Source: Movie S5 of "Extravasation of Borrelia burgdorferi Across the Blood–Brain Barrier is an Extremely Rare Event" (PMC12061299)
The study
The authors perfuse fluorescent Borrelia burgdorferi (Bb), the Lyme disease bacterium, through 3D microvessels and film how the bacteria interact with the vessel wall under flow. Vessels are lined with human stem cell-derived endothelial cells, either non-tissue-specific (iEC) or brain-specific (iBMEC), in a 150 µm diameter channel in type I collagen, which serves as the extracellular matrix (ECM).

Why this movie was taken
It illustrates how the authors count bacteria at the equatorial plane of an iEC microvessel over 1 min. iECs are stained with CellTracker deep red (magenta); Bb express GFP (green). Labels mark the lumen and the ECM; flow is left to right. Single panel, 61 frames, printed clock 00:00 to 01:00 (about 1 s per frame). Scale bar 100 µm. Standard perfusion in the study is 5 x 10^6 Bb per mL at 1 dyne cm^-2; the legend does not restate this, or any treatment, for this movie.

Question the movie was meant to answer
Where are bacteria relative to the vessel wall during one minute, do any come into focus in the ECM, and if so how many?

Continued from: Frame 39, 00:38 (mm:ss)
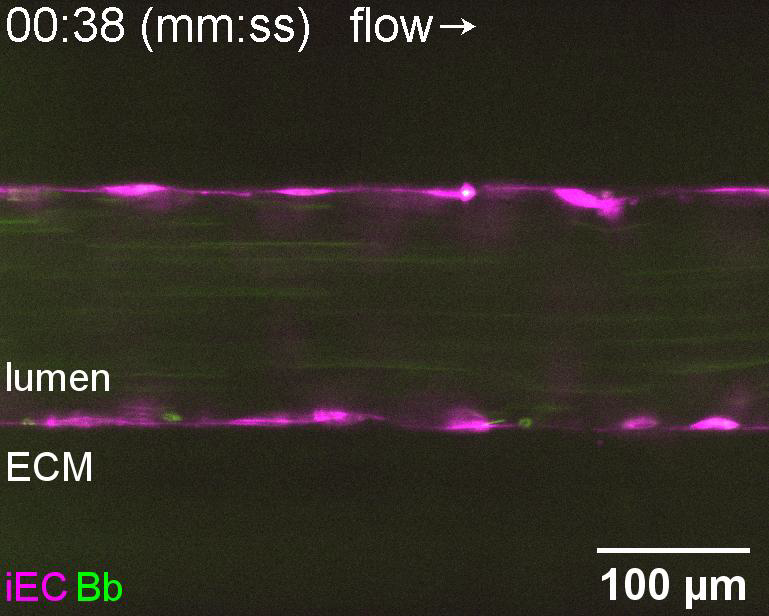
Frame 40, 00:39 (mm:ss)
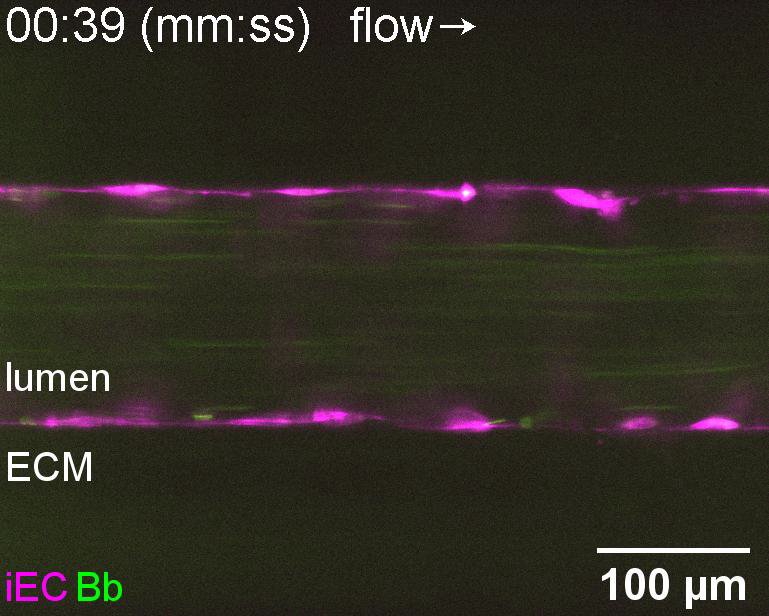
The mobile Borrelia keeps moving along the lower endothelium at an almost constant pace, about 20 µm this second, its third similar step. It has straightened from the thick, tilted form of 00:38 into a rod about 13 µm long, parallel to the thin endothelium and a few micrometres to its luminal side. Lying flat would allow contact at several points, yet it has not slowed, so any bonds must be very brief or absent.

A second bacterium passing only about 6 µm deeper into the lumen provides a close comparison: flow smears it into a streak about 30 µm long within one exposure, while the mobile cell remains sharp. The steep rise of flow speed away from the wall accounts for this contrast, since fluid at 9-10 µm moves about three times as fast as fluid at 3 µm. Wall contact is therefore not needed to explain the mobile cell's slowness.

The curled neighbour of the tethered rod closes from a ring into a dimmer, more compact form without travelling. The other tethered cells hold, and the ECM count remains two.

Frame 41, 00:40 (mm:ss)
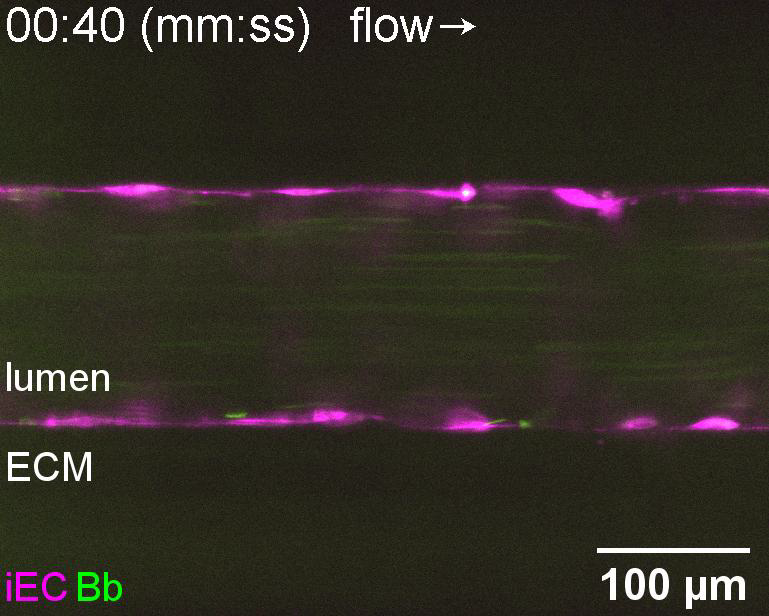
The mobile Borrelia reaches the next lower iEC without arresting: it moves about 22 µm in this second, its fourth similar step, and now lies over that cell's thin upstream margin. It remains a sharp rod about 13 µm long, a few micrometres to the luminal side, and its GFP stays bright. Four nearly equal steps over different stretches of endothelium fit steady carriage in the near-wall flow better than adhesion, which would be likely to vary from cell to cell. Very fast bond exchange would look the same.

The tethered rod's neighbour tightens from a dim, broad spot into a smaller, brighter one without travelling, so its curled body has probably contracted further or rotated into focus. The rod itself holds.

Near the bulging upper iEC, one streak slopes away from the wall just upstream and a fainter one slopes back downstream, again supporting deflected flow. The ECM count remains two.

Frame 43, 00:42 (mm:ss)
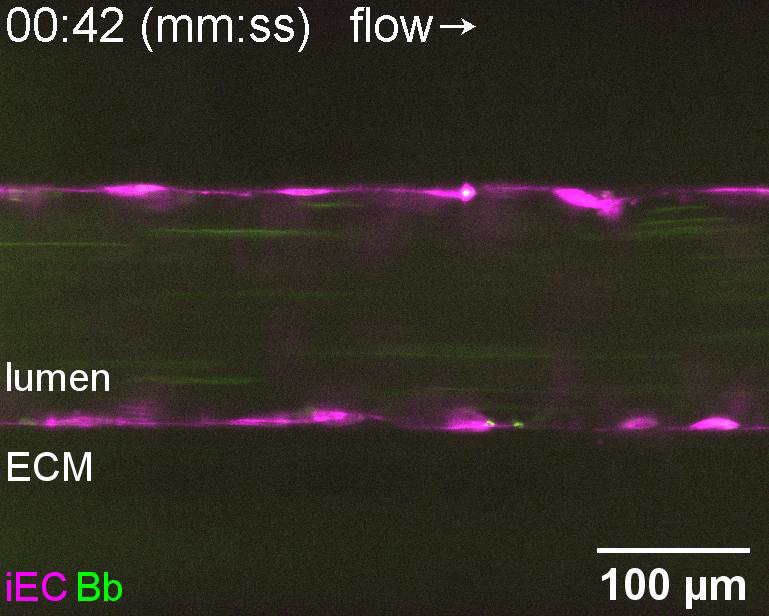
The mobile Borrelia keeps its pace along the lower endothelium and rises over the next iEC, almost leaving focus. It advances about 22 µm by 00:41, then about 24 µm to 00:42, when it is a faint haze on the upstream, luminal shoulder of that iEC's thick part, about 3 µm farther from the wall. Fluid passing around a raised cell would lift it in this way and could steer it partly out of the plane. Neither arrest nor crossing is visible.

The tethered rod shortens to a compact spot at its iEC, probably curling or turning out of plane. Its downstream neighbour tightens and shifts about 4 µm upstream by 00:42. Flow alone would not push it that way, so flagellar movement or recoil about a tether is likely. The faint plume beside it persists, and the bacterium on the upper endothelium has held for ten seconds.

Several streaks downstream of the bulging upper iEC slope back toward the wall, again supporting deflected flow. The ECM count remains two.

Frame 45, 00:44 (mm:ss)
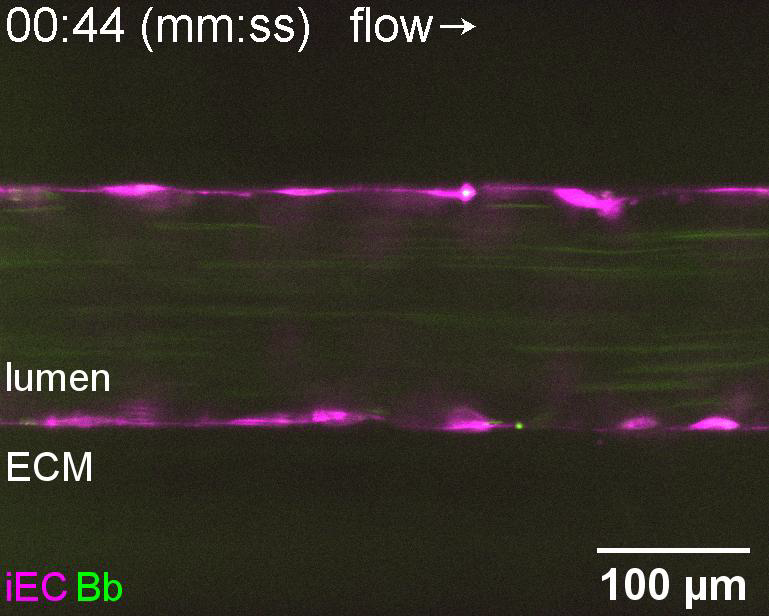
The mobile Borrelia crosses over the iEC without being caught. Its dim, blurred GFP lies above the cell's crest at 00:43 and over its downstream side at 00:44, two further steps of about 21 and 23 µm. It has kept its pace while partly out of focus.

The tethered rod uncurls while still resisting the flow: by 00:43 its compact form has opened into a thin, dimmer rod reaching about 10 µm downstream from its iEC, and it stays that way at 00:44. That fits a living cell held near its upstream end, its free part straightened by flagellar bending, the flow, or both. Its neighbour becomes a compact, bright spot but stays about 4 µm upstream of its 00:41 position. It has therefore drawn its body toward an upstream attachment, or crawled slightly, against the flow.

At 00:44 one long streak, roughly 40 µm from the upper wall, dips away opposite the bulging iEC and rises again downstream. Both bends in a single path strengthen the deflected-flow reading. No bacterium is in focus in the ECM, and the count remains two.

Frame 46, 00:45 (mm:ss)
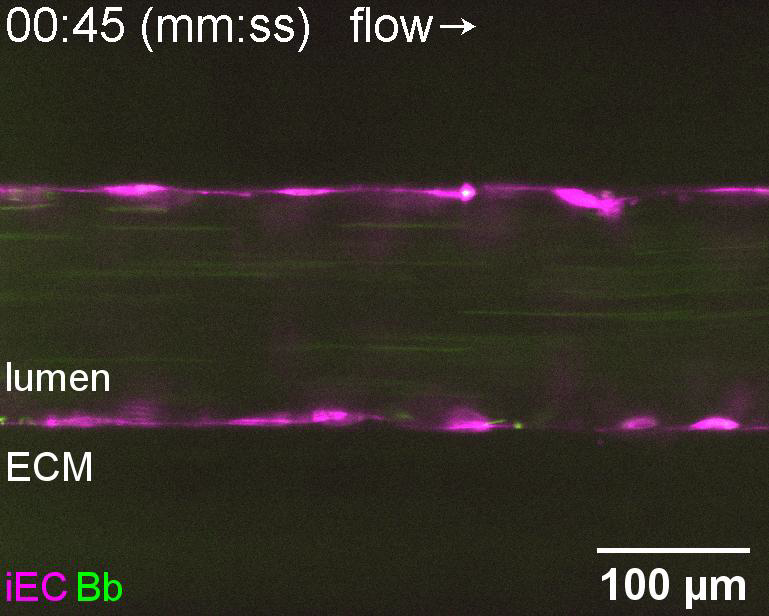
The mobile Borrelia comes back toward focus beyond the iEC it has just crossed. Its GFP, roughly 12 µm long and now brighter, lies a few micrometres to the luminal side of the thin stretch just upstream of the tethered rod's iEC, about 18 µm farther along than at 00:44 and closer to the wall. The unbroken series of steps makes this the same cell and not a new arrival. It has now passed several iECs over about 14 seconds without stopping.

Another bright signal appears at the upstream edge of the lower wall, separate from the tethered cell there, and may be a further near-wall arrival.

The tethered rod brightens and raises its downstream end about 2 µm toward the lumen while staying anchored by its iEC, repeating its earlier pivoting. Its neighbour dims slightly in place, probably turning partly out of focus. No bacterium is in focus in the ECM, and the count remains two.

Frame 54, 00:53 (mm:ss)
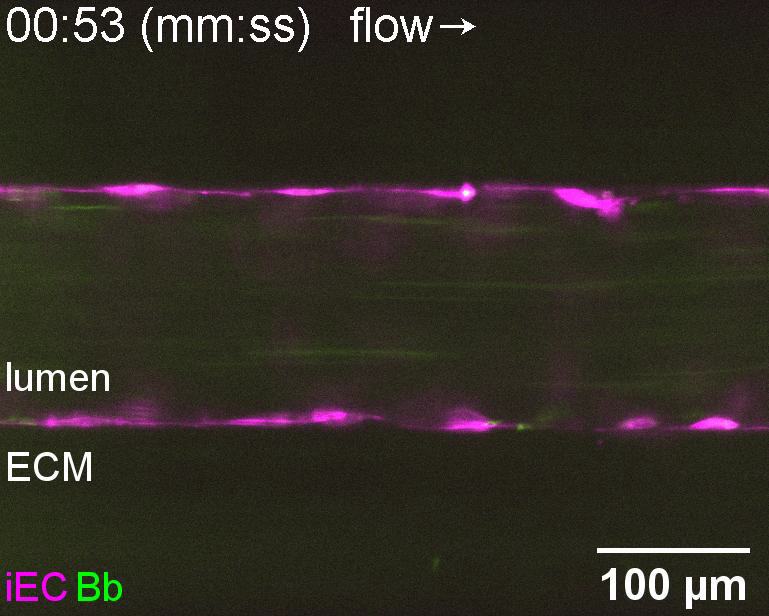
The mobile Borrelia is slowed in the pocket just upstream of the tethered rod's iEC. From 00:46 to 00:48 its steps fall to 13, 8 and then 5 µm, and it turns nearly upright as a small, bright spot against the foot of the cell. Flow is slowest in such a corner, and brief contact may add to this. It is not captured: from 00:49 it climbs over the iEC, regains 10-18 µm per second, passes the tethered rod and its neighbour, and is a haze beyond them by 00:53.

The matrix has a new candidate. A faint haze about 100 µm into the lower collagen at 00:51 becomes, by 00:53, a dim, short rod about 90 µm from the endothelium, roughly 10 µm visible and nearly perpendicular to the vessel. It probably entered the plane from neighbouring collagen, edging toward the vessel. It is a provisional third ECM count, probably a new cell: the earlier lower-collagen swimmer vanished about 130 µm away and would have needed a steady, straight 5 µm/s to arrive, above the 4 µm/s top speed reported for Borrelia moving through mouse skin (PMC2408724).

The tethered rod keeps its place; its neighbour opens at 00:49-00:50 and ends about 1 µm downstream of its 00:45 position. The arrival at the upstream edge of the lower wall has stayed for eight seconds, so it is probably held. No crossing is visible.

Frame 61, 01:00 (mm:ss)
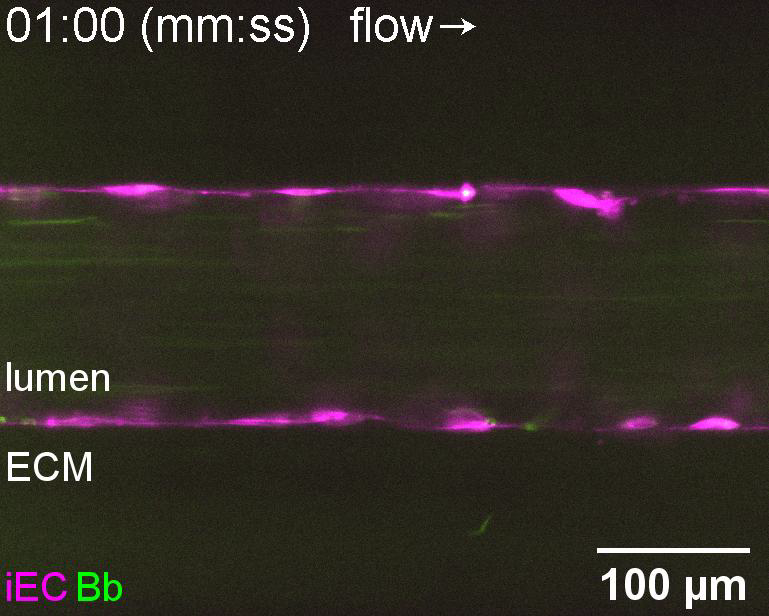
The deep-collagen Borrelia changes from nearly staying put to travelling, which confirms a motile bacterium in the matrix. From 00:53 to 00:56 it brightens and compacts while edging only about 4 µm toward the vessel. At 00:57 it stretches out and shifts about 12 µm vesselward, and by 00:58 it lies roughly 23 µm from its 00:56 position, downstream and nearer the wall. By 01:00 it is a bent rod about 18 µm long, centred roughly 65 µm from the endothelium instead of 90 µm. It is probably the same cell uncurling, reorienting and swimming off, as the lower-collagen swimmer did earlier. The unfolding inflates the apparent speed, and moving toward the lumen argues against outward seepage.

At the lower wall, three Borrelia have now resisted flow for the whole minute, changing outline with little net travel. The later arrival at the upstream edge also stays, stretching at times toward the tethered cell beside it, and the one on the upper endothelium has held since 00:32. The mobile cell drifts on as a blurred haze at about 14-25 µm per second and is at the downstream edge of view by 01:00. Three ECM appearances are now clear and probably represent three cells. No crossing was seen, so these bacteria probably entered the matrix earlier or outside this plane.

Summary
The iEC layer separates a flowing lumen from collagen, and Borrelia behave differently in each place. Flow carries most luminal bacteria past as streaks, at about 250 µm/s on the axis and 20 µm/s at 3 µm from the wall, steadily throughout. That is gentle: roughly 0.07 dyne cm^-2 at the wall if the medium is about as viscous as water. Three bacteria hold their places on the lower wall all minute while bending, curling and pivoting, as expected of living cells attached at a few points. A fourth comes to rest on the upper endothelium at 00:32 and stays; a fifth appears at the upstream lower wall at 00:45 and stays. Another travels the full length of the lower wall from 00:31 to 01:00, usually at about 20 µm/s, without arresting.

In the collagen, bacteria alternate between staying put and moving. One stays about 35 µm from the lower wall until 00:23, travels, and is gone by 00:27. One in the upper collagen swims toward the vessel from about 00:10, leaves focus at 00:18 and continues as a haze to within about 10 µm of the wall by 00:21. Another emerges from 00:51 and moves off by 01:00. The iECs do not visibly change, and no crossing is seen.

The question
The movie answers this well for one plane. Most bacteria are in the lumen, a few are on or very near the endothelium, and some come into focus in the ECM. I count three: lower collagen (dim at 00:00, sharper by 00:05, clear at 00:19), upper collagen (clearest at 00:14) and deeper lower collagen (00:53-01:00). The authors' legend also gives three. Re-entry of the first cell as the third is unlikely: it would need about 130 µm of straight swimming in 25 s, faster than the 4 µm/s maximum reported in mouse skin (PMC2408724). The frames at 00:34 and 00:40 show none, so a single snapshot would undercount. One plane cannot show whether wall-associated cells lie on, within or beneath the endothelium, or when the ECM bacteria crossed.

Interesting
1. Matrix Borrelia switch between staying put and swimming, and all three move nearer the lumen while travelling. They may search the collagen without direction, pausing at fibres. I am confident of the switching, but not of any directional preference with so few cells. Fast 3D tracking with collagen reflection imaging, including non-motile mutants, would test this.

2. Slow travel along the wall need not mean adhesion. The mobile cell, and others at 00:10-00:13 and 00:23-00:32, move at about the speed of the fluid a few micrometres from a surface. In mice, dragging spirochetes take 3-20 s per 100 µm (PMC2542414), which overlaps that speed, so speed alone cannot identify dragging in flow this gentle. The slowing to 5 µm/s in the pocket before an iEC at 00:48 may be contact or stagnant fluid. Similar-sized beads and adhesin mutants across shear levels would separate these.

3. Streaks bend around an iEC bulging into the lumen (00:20, 00:29, 00:40, 00:44), and near-wall cells rise over other raised iECs. Cell shape may therefore alter local shear and where bacteria meet the wall. Deflection is convincing; any effect on attachment is a guess, since none was seen to attach at the bulge. Bead velocimetry and attachment maps around many bulges would test it.

